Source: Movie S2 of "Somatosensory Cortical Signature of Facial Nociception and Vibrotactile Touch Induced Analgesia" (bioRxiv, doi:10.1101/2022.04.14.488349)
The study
The authors apply heat or mechanical stimuli to the whisker pad of awake, head-fixed mice, score behaviour such as whisking and face wiping, and ask whether and how the primary somatosensory barrel cortex handles touch and noxious input from the face.

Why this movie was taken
It gives example trials of wide-field calcium imaging during von Frey filament stimulation of the whisker pad (1 g, about 1 s, every 12-16 s). Neurons express GCaMP7f (synapsin promoter, AAV). Left: false-colour cortical signal, presumably haemodynamics-corrected dF/F; no colour scale is visible in the frames supplied. Light-blue lines, when shown, are probably Allen atlas area borders fitted to the imaged barrels. Right: the mouse under infrared light; coloured dots are probably DeepLabCut tracking points, the method used to identify wipe trials. Cortex was acquired at 40 fps with alternating 405/475 nm light, behaviour at 200 fps. Playback speed and scale are not given.

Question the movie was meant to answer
Does the barrel cortex calcium signal change around filament stimulation, where and when, and how does any change relate to the animal's movements?

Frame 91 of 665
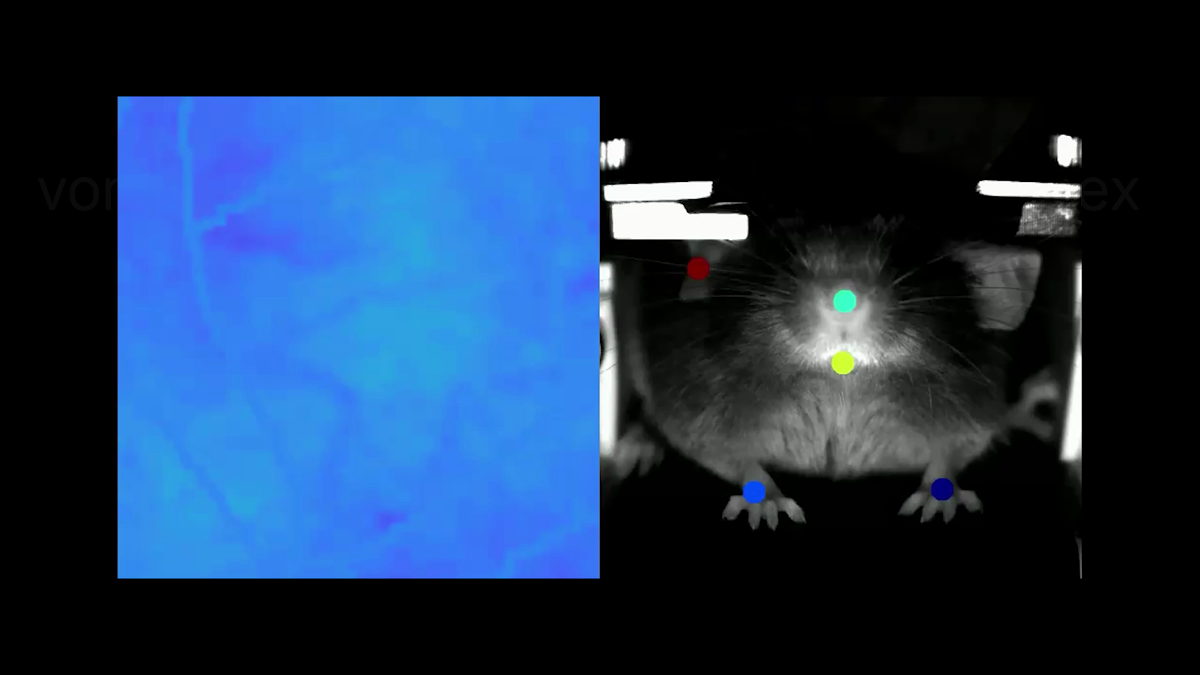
The barrel cortex looks close to rest here: GCaMP7f signal is low and nearly even across the window, with only a faint, broad patch slightly above its surroundings and no sharply bounded active spot. Without a scale, I can't call that patch a response; it could be ongoing activity. Some of the branching lines are drawn area borders; the fainter dark streaks between them may be vessels, so differences along those could be residual blood-volume or motion effects.

The mouse is quiet in posture, with both forepaws lowered and away from the face and the whiskers fanned out on both sides. One frame can't show whether it is whisking, and I see no clear filament contact on the pad.

In the known pathway, mechanoreceptors in whisker follicles and facial skin excite trigeminal ganglion neurons. Brainstem trigeminal nuclei relay this across the midline to the thalamus, which drives the barrel cortex, where each barrel mainly represents one whisker. Synapsin-driven GCaMP7f reports calcium entry accompanying spiking and synaptic activity, pooled over many neurons and weighted toward superficial layers.

A 1 g filament probably recruits touch afferents and perhaps some high-threshold ones. The test is whether cortical calcium changes at contact, or instead follows whisking and wiping, since self-generated movement also feeds back into this cortex.

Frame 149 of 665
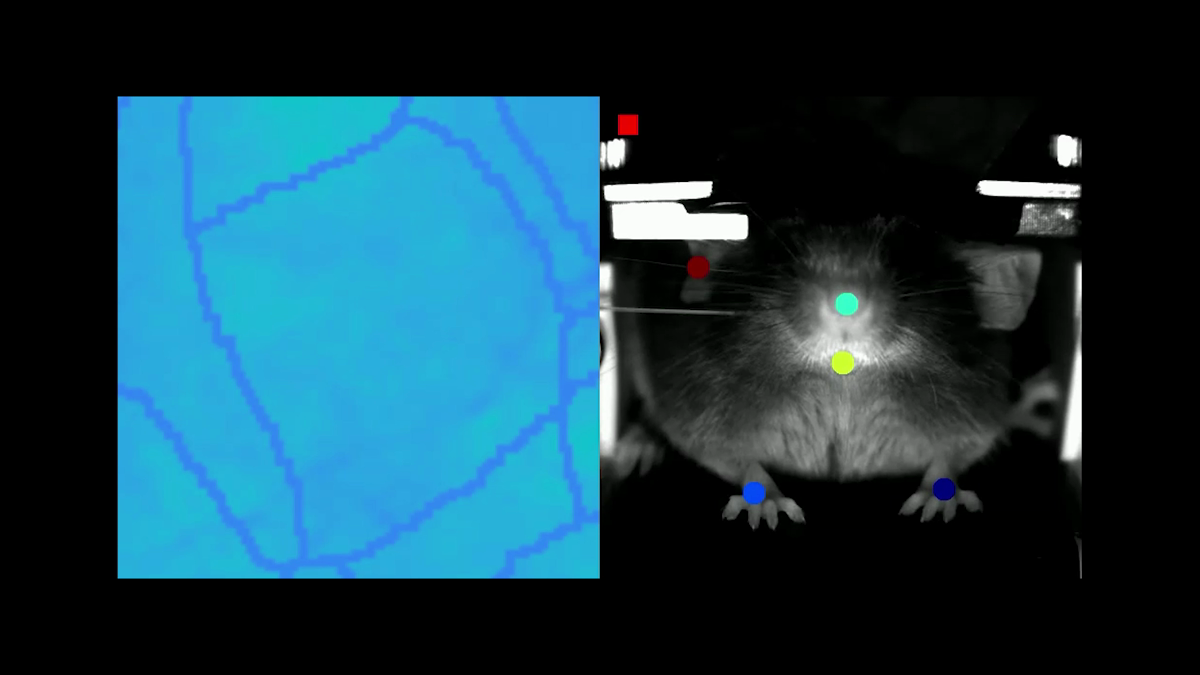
The cortex has moved out of its low, fluctuating state into a broad calcium rise. GCaMP7f signal drifts up, sinks again, and then, just before the stimulus marker is first seen, lifts across part of the barrel field and most strongly in the adjoining area at the top of the map. By now that peak has eased while the rest of the window has caught up, so activity looks spread out rather than confined to one barrel.

The filament tip is now among the whiskers beside one whisker pad, but the rise began before any filament was in view, so it wasn't driven by visible contact. Nor do the whiskers visibly drive it: they stay almost still while the signal lifts, and start to swing on both sides only as the filament comes in. Anticipation, arousal, a cue from the moving device, ongoing activity, or imperfect alignment of the two recordings could explain that lead. Both forepaws remain lowered, so wiping isn't driving it. The whisker movement on approach means that touch and whisking will be hard to separate from here.

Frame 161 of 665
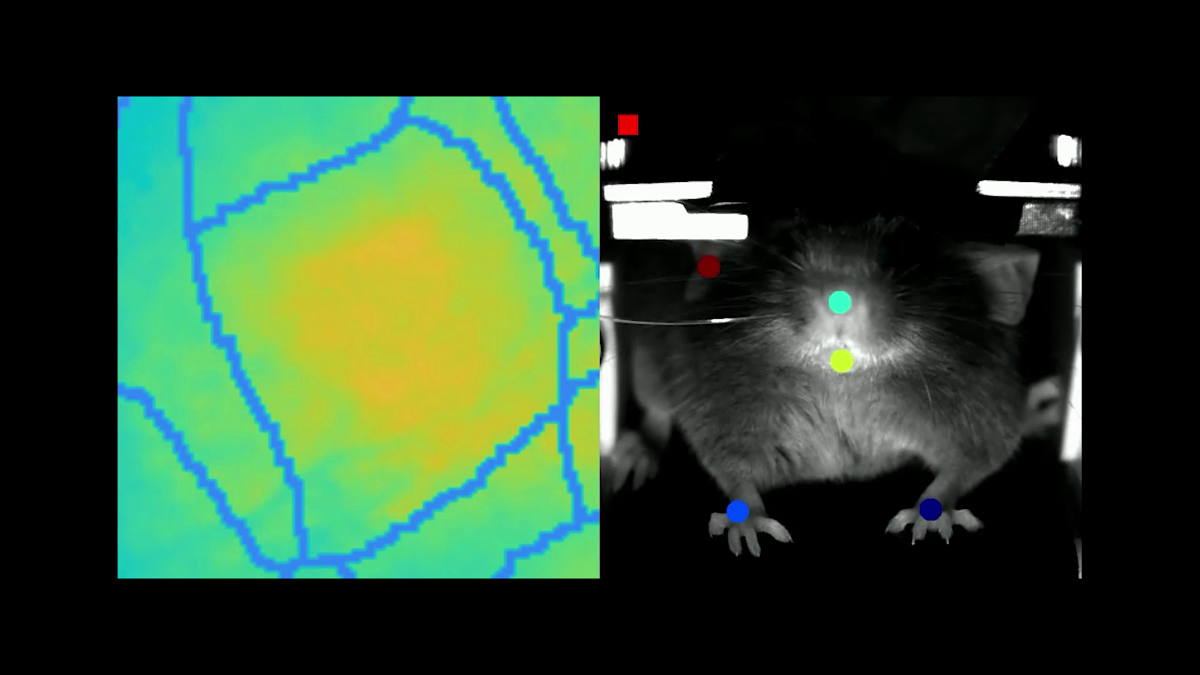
The barrel cortex now responds strongly to the filament. GCaMP7f signal lifts only slightly as the tip reaches the whisker pad, then climbs steeply once the filament bows, a sign that it is pressing with about its rated force. The strongest rise fills much of the large central area, probably the barrel field, and extends toward one edge; neighbouring areas rise less. Trigeminal touch input arriving through the thalamus would explain this focus. Its breadth probably reflects several whiskers and skin sites being pressed, spread through cortical connections and scattered light.

The forepaws extend downward and toward the stimulated side while the trunk shifts, a bracing or postural reaction, not a wipe. This starts as the cortical signal is building, so movement or arousal may add to the wider rise, and touch cannot be fully separated from pain.

Correction: the pre-contact rise I stressed earlier was small beside this one and may have been ongoing activity.

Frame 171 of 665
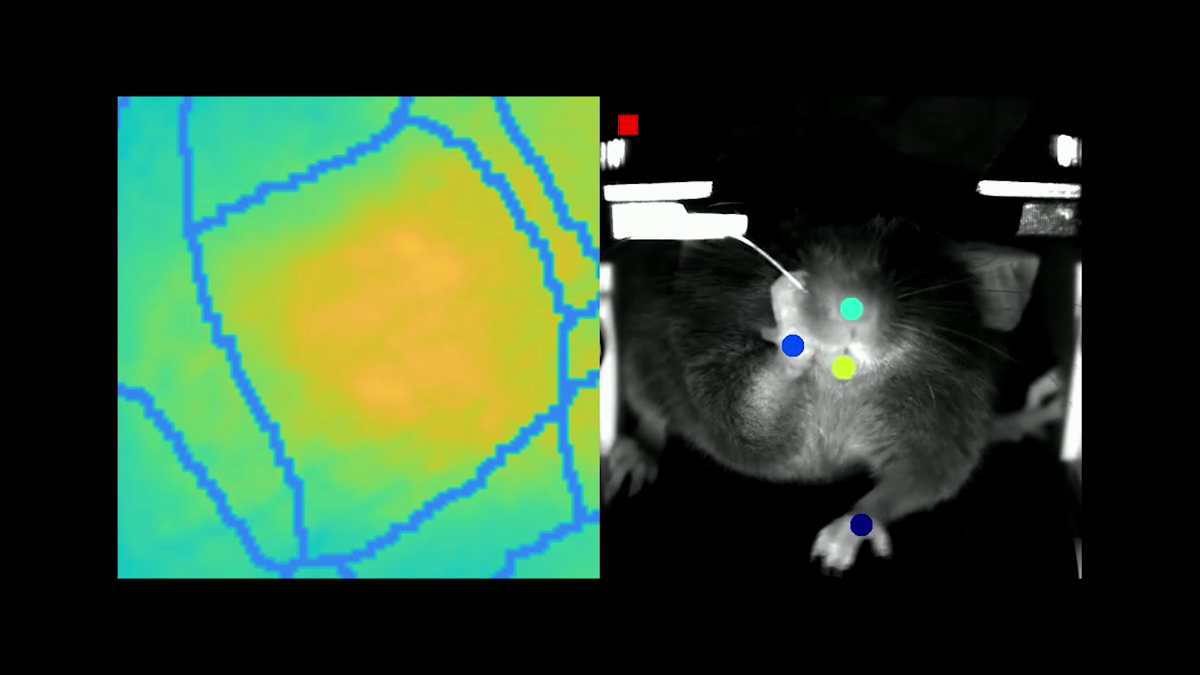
The mouse now wipes the stimulated side of its face. While the filament still presses on the whisker pad, the forepaw on that side leaves its lowered position and swings up beside the muzzle. It then sweeps over the pad and the filament is pushed upward, while the trunk leans and the other forepaw stays down and shifts toward the midline. A reach aimed at the touched side suggests a defensive response, but it doesn't show that the mouse feels pain.

Barrel cortex activity was already high and still climbing before the paw lifted, so feedback from the wipe can't have started it. During the reach GCaMP7f signal brightens a little more, then levels off, becoming more confined to the barrel field as areas on one side dim. Continued filament input and slow indicator decay probably sustain it; paw contact may now add to it. This order doesn't show that cortex commands the wipe, since brainstem circuits could.

Correction: the earlier "bracing" may have been preparation for this wipe.

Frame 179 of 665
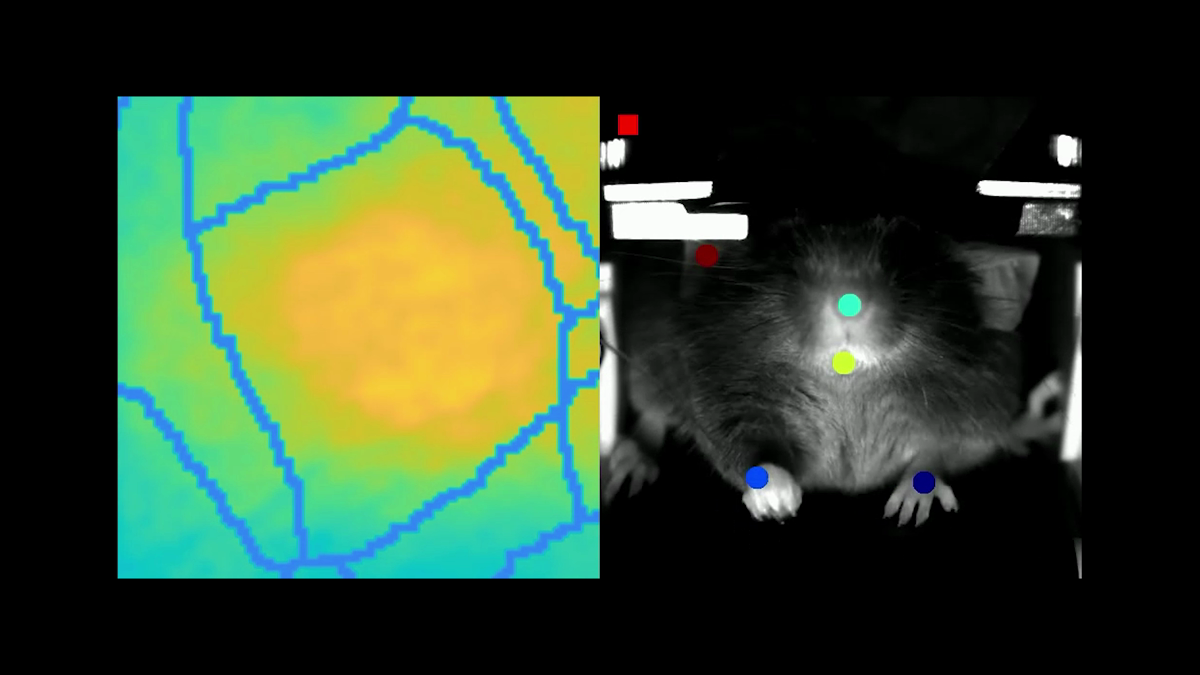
The wipe finishes as a single downstroke, and the irritant is gone from the skin. As the forepaw sweeps past the mouth, the filament leaves the whisker pad and is displaced to the side. The opposite forepaw lifts briefly under the chest during the stroke, so the wipe is a whole-body adjustment, though only one paw strokes the face. The wiping paw then drops, the trunk returns toward symmetry, and both forepaws come down away from the face.

Barrel cortex activity outlasts contact with the pad. GCaMP7f signal creeps upward again while the paws come down, filling in more evenly and widening within the barrel field, while the area beyond its lower edge dims slightly. The gain is small beside the rise at contact. Slow indicator decay could hold the signal up but not raise it, so calcium entry or indicator binding is probably still adding. A fresh sensory volley from the paw dragging across the whiskers and from the filament's release, seen with a lag, is a likely source; whisking or arousal could contribute.

Correction: the levelling-off I described was only a brief pause.

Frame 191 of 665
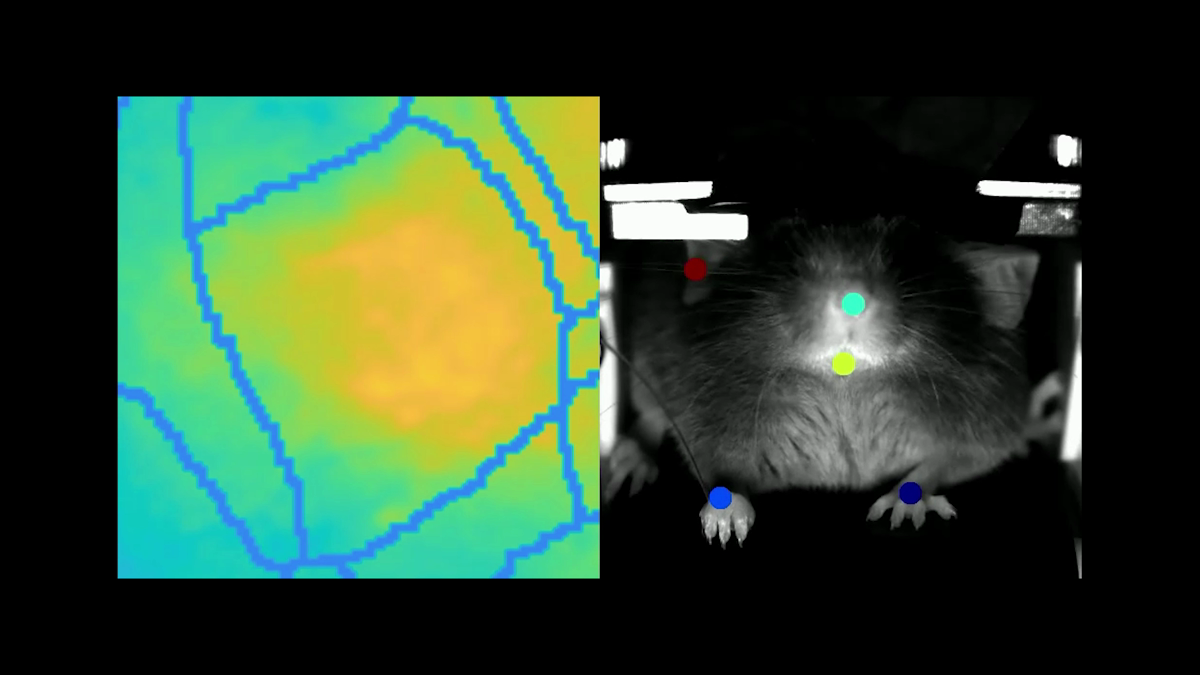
The barrel cortex response has turned over and begun to fade now that the wipe is done. GCaMP7f signal in the barrel field peaks just after the forepaw lands, while neighbouring areas on its outer side are already falling; the barrel field's own outer side then drops soonest, leaving the opposite half still active. Losing fresh input from the pad, while calcium is cleared and the indicator slowly unbinds, would explain the decline. Its lopsidedness suggests that some whisker or skin representations stay driven longer or had responded more strongly, though a broader fall in arousal-linked activity could contribute.

The mouse returns to a quiet, symmetrical posture and makes no second wipe. Its wiping paw shifts outward with the filament lying against it, probably pinned or dragged along; that contact could now feed forelimb cortex rather than barrel cortex. The stimulus marker goes off just as the barrel field starts to fall, but the pad had lost the filament about a quarter of a second earlier if the marker lasts about one second, so lost skin contact with a lag remains the better explanation.

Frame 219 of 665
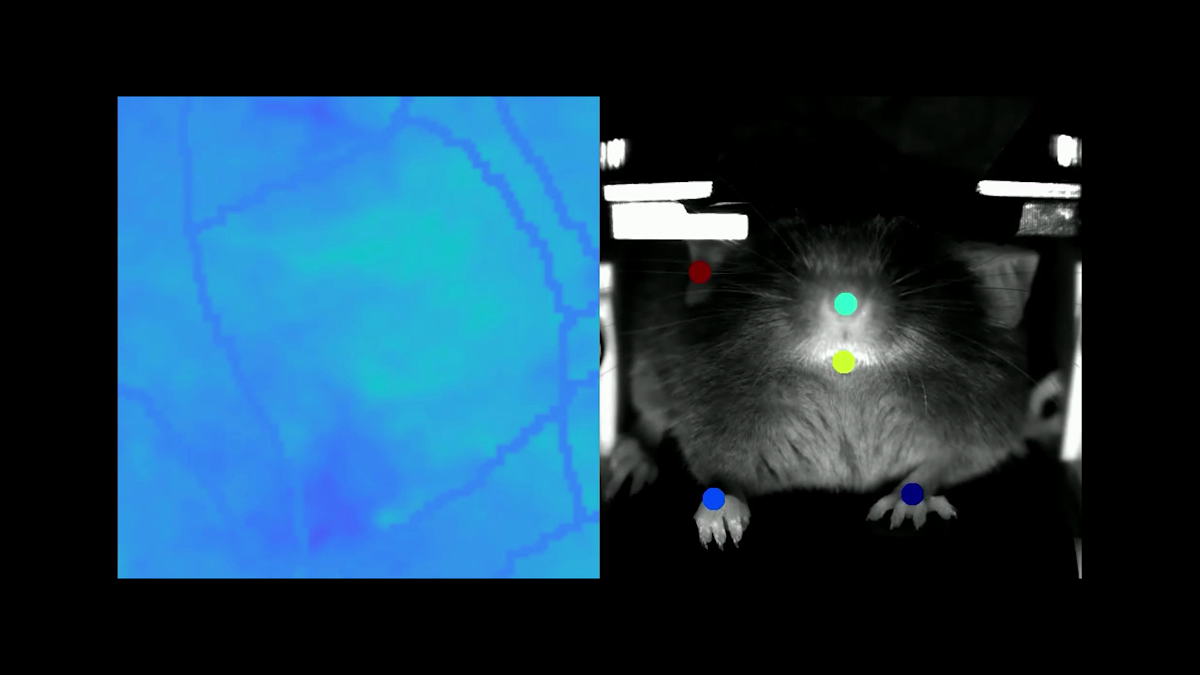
The barrel cortex is now settling back toward its resting state, with no new drive to hold up the response. GCaMP7f signal falls throughout the window without rebounding, and the most active part of the barrel field dims in place rather than spreading, remaining only slightly above its surroundings. Reduced trigeminal input, with calcium clearance and indicator unbinding, probably explains this. The accompanying fall in neighbouring areas suggests that a shared movement or arousal component is also ending.

The filament comes free of the paw early in the decline, swings back beside the cheek and is then withdrawn. It may brush whiskers, but no second rise follows. The mouse keeps both forepaws lowered and makes no further wipe, so the cortical tail outlasts the overt behaviour.

Small patches near the upper and lower edges now sit lowest. Suppressed activity is possible, but imperfectly corrected blood-volume changes could produce the same dip.

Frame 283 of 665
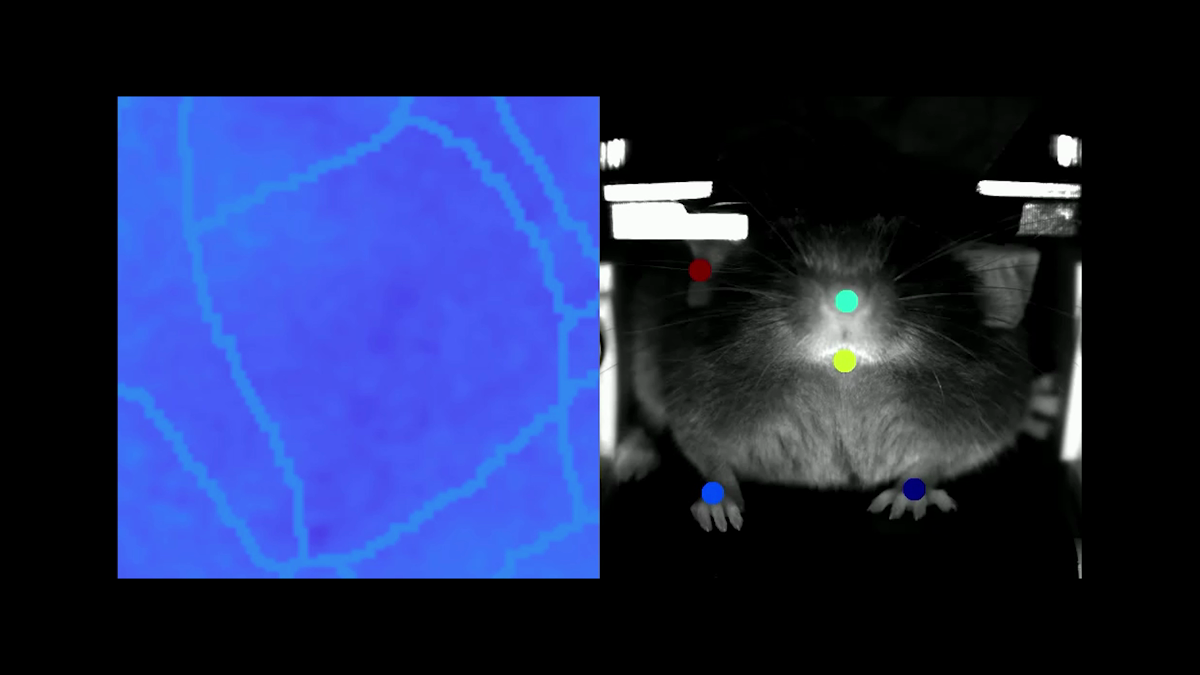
The barrel cortex loses its remaining response, bottoms out, and then lifts slightly as the mouse starts to whisk. GCaMP7f signal falls quickly across the whole window, and the last active patch in the barrel field dissolves in place. At the low point the whiskers are almost still. They then sweep back and forth on both sides for a sustained bout, with the paws planted and no filament in view, and the signal rises as the bout begins and sags as it ends. The partial rebound is therefore probably whisking-related, through whisker feedback, arousal, or both.

This bout acts as a natural control. Whiskers move about as much between frames as during the stimulus, yet the rise is several times smaller than the filament response and is strongest beyond the field's lower borders rather than in its centre. Whisking without touch also changes few superficial barrel neurons in resting mice (PMC6565743). Whisking alone is thus unlikely to explain the large response, though a just-driven cortex might respond less.

The low point itself may reflect reduced firing after strong drive, falling arousal, or incompletely corrected blood-volume change.

The current frame probably starts another trial: forepaws, hind feet and whiskers change position together without visible transition. Its low, even signal therefore looks like a fresh pre-stimulus state rather than the end of this recovery.

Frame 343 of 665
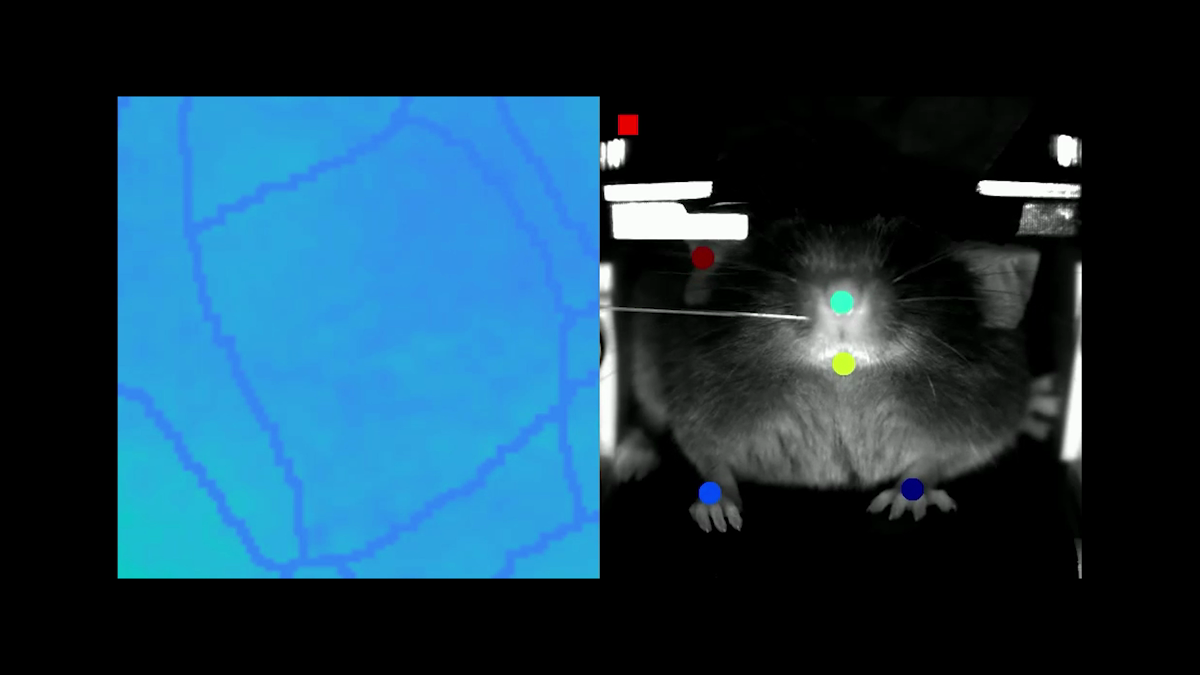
The cortex becomes broadly active before the filament is seen touching the pad. After a slight further dip, GCaMP7f signal first rises in the area adjoining the barrel field at the top of the map and extends toward the field, while whiskers and face are almost still. It then climbs across the whole window around the time the stimulus marker appears. By filament arrival the barrel field is up too, but its inner part lags and the highest signal lies beyond its lower outer border.

That pattern fits a widespread drive, such as arousal or cues from the moving device, better than touch relayed to particular barrels. The filament is still nearly straight, so it is probably pressing little yet. The forepaws stay lowered. The nose makes a small lift just as the window-wide climb begins, and the whiskers swing more strongly as the filament comes in. Facial movement therefore comes too late to explain the first rise, but could feed, or share a cause with, the broader climb. Imperfect alignment of the recordings remains possible.

Correction: a similar lead on this second trial makes the earlier pre-contact rise harder to dismiss as chance ongoing activity.

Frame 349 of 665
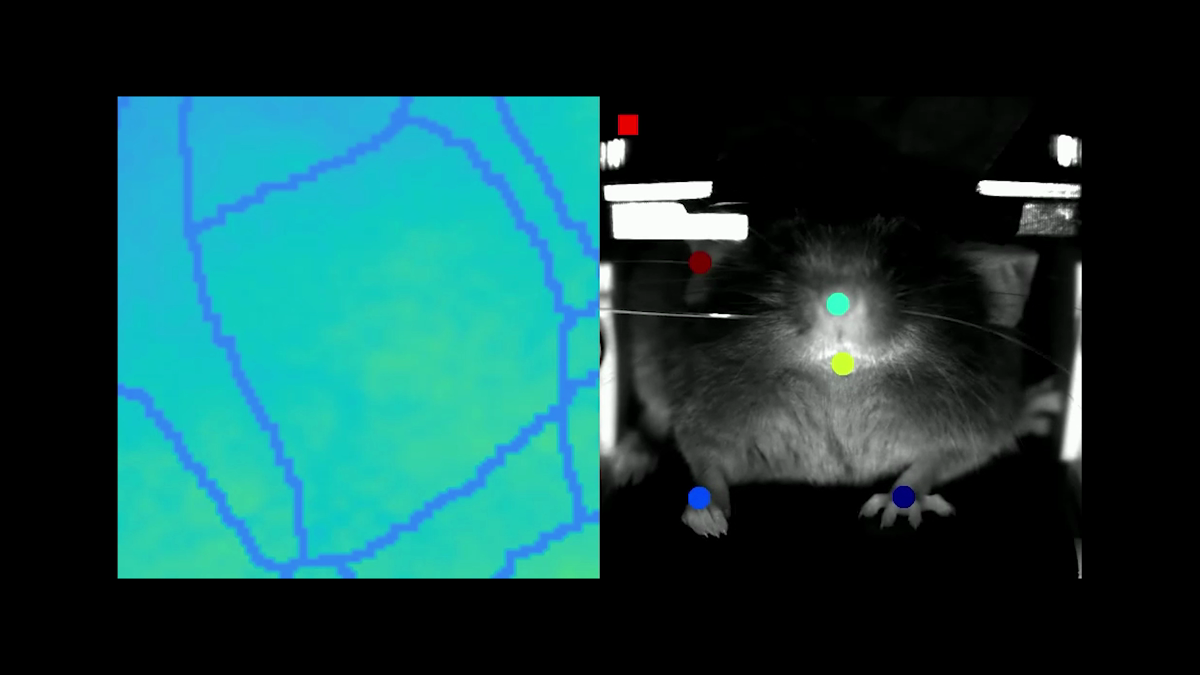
The barrel cortex now joins the second trial's response fully: a focused rise builds on top of the broad one. GCaMP7f signal climbs across the window, then steps up sharply, most strongly in the inner, lower part of the barrel field that had been lagging. The area at the top of the map, where the early rise began, is now among the weakest. That shift from widespread to barrel-centred activity fits trigeminal touch input from the filament at the whisker pad, relayed through the thalamus and spread across neighbouring barrels.

Movement remains a serious rival. Whiskers on the opposite side have changed position before the steepest step, suggesting bilateral whisker movement, while the nose and both forepaws drift toward the stimulated side. Self-generated whisker input and arousal could therefore add to the rise. Both paws remain lowered, so no wipe is driving it. The shift resembles the postural change before the first wipe, and may again be preparation.

